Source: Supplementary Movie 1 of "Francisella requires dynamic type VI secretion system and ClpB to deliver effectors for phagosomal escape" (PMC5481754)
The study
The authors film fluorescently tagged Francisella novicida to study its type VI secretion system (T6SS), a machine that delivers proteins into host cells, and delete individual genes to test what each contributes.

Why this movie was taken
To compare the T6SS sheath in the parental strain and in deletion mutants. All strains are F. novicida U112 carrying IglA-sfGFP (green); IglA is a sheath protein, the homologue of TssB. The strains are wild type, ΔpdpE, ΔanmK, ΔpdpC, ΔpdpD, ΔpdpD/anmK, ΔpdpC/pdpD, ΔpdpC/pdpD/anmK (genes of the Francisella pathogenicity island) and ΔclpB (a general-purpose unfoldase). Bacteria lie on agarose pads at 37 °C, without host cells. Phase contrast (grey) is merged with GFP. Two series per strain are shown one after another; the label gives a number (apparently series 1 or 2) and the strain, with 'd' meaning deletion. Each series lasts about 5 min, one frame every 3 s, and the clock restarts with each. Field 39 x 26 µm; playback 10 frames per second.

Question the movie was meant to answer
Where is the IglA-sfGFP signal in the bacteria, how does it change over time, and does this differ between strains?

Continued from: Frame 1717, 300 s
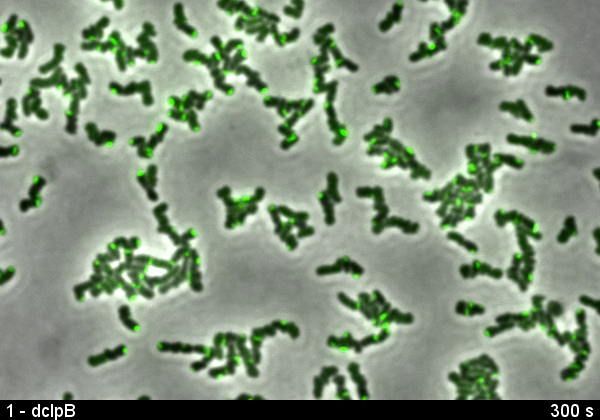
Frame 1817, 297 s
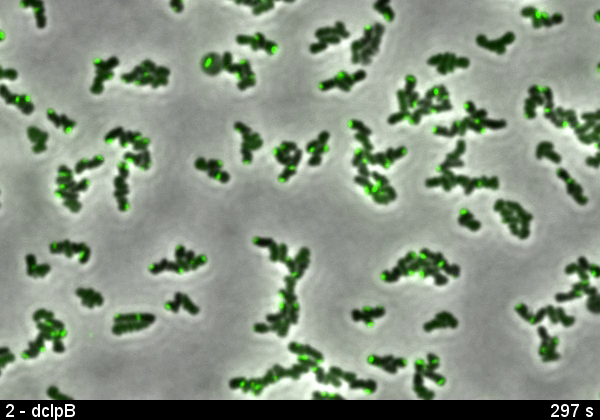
Without ClpB, this second field of bacteria again adds new IglA structures but clears none, so the block in disassembly is reproducible. The polar focus in the small cluster at the right of centre, the foci in the arched colony below it and those in the short chains all stay in place from 45 to 297 s. Nearly all foci present at the start remain, so the subunits appear to stay trapped.

At least eight foci form during the series. In a small cluster at the left, a focus appears by 93 s and grows across the cell as a streak about 0.6 µm long by 165 s. It is shorter and brighter at 177 s, as expected of contraction, and the spot is then unchanged to 297 s. Elsewhere a streak grows beside an older focus from 201 s and has shortened by 273 s. Other elongated structures, a bright streak in the looped colony and one inside a swollen, round, probably damaged cell, persist and could be unfired sheaths, bundled spent ones or aggregates.

Together, the films suggest that ClpB takes over ClpV's recycling role but is dispensable for assembly and contraction, while PdpE, AnmK, PdpC and PdpD are dispensable for the whole cycle, as cargo or accessories could be. Cells without ClpB can probably keep firing only while unassembled subunits last or are newly made. ClpB's reported presence on contracted sheaths (PMC7182274) favours direct action, which is untested here.

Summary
Francisella cells draw soluble IglA into a T6SS sheath, apparently contract it, then dismantle it for reuse. In wild type, most cells are diffuse at 0 s and a minority carry foci or short streaks. One wild-type cell shows the whole cycle: a focus by 24 s, a streak about 0.6 µm long at 120 s, a shorter, brighter spot at 132 s, then fading until about 220 s. The sparse ΔanmK field shows the exchange with the cytoplasm best: in one lone rod a structure grows until 96 s, is compact at 108 s and gone by about 165 s as the cytoplasm refills, with total signal nearly constant. ΔpdpE, ΔpdpC, ΔpdpD and the double and triple mutants run the same cycle, with no visible coordination between neighbours. ΔclpB differs: about half the cells hold foci from 0 s, and in both fields these persist to the end (300 and 297 s). New sheaths still grow and shorten there (for example by 192 s, and by 177 s in the second field), but none is cleared. ClpB is therefore probably needed for the recycling that ClpV does in other bacteria, not for building or firing. The stroke itself, expected to take milliseconds, is inferred from streaks that become spots in under 12 s.

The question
The movie answers this clearly for location and for ΔclpB, and partly for subtler differences. IglA-sfGFP is diffuse in most cells and concentrated in streaks or foci, often at poles or cell edges, in a minority (wild type 0 s, ΔanmK 12 s); other work calls assembly exclusively polar (PMC5924787). Structures appear and compact over minutes in every strain, including the triple mutant (first field, 78–126 s). They fade in every strain except ΔclpB, where about 99% of initial foci keep more than half their brightness, against 0–60% elsewhere. PdpE, AnmK, PdpC and PdpD look dispensable for cycling. Assembly rates cannot be compared closely because cell density, bleaching and image brightness differ, and effector delivery is invisible here.

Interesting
1. Cytoplasm darkens as a sheath grows and refills as it goes, while the cell's total signal stays nearly constant (ΔanmK curved rod, about a third lost by 144 s and mostly regained by 216 s). One sheath may consume much of the IglA pool, limiting cells to one or two at a time. Fairly confident; test by measuring soluble and assembled fluorescence per cell while varying IglA and IglB levels.

2. Removal of compact spots takes from about a minute to more than four minutes, even within a strain, whereas growth takes about a minute. ClpB may be scarce or occupied with other substrates, so recycling could set the firing rate. Moderately confident, because some lasting foci may be stalled sheaths; test by imaging tagged ClpB with IglA and titrating ClpB.

3. ΔclpB cells go on assembling and contracting sheaths although spent ones are never cleared. Spent sheaths therefore do not shut the machine down at once; the unassembled IglA left in a cell may decide how many more times it can fire. Moderately confident, because in the companion film ΔclpB cells that also lack PdpB keep about a quarter as many foci, so some are probably aggregates; test by following single ΔclpB cells for longer and comparing firings with remaining soluble IglA.

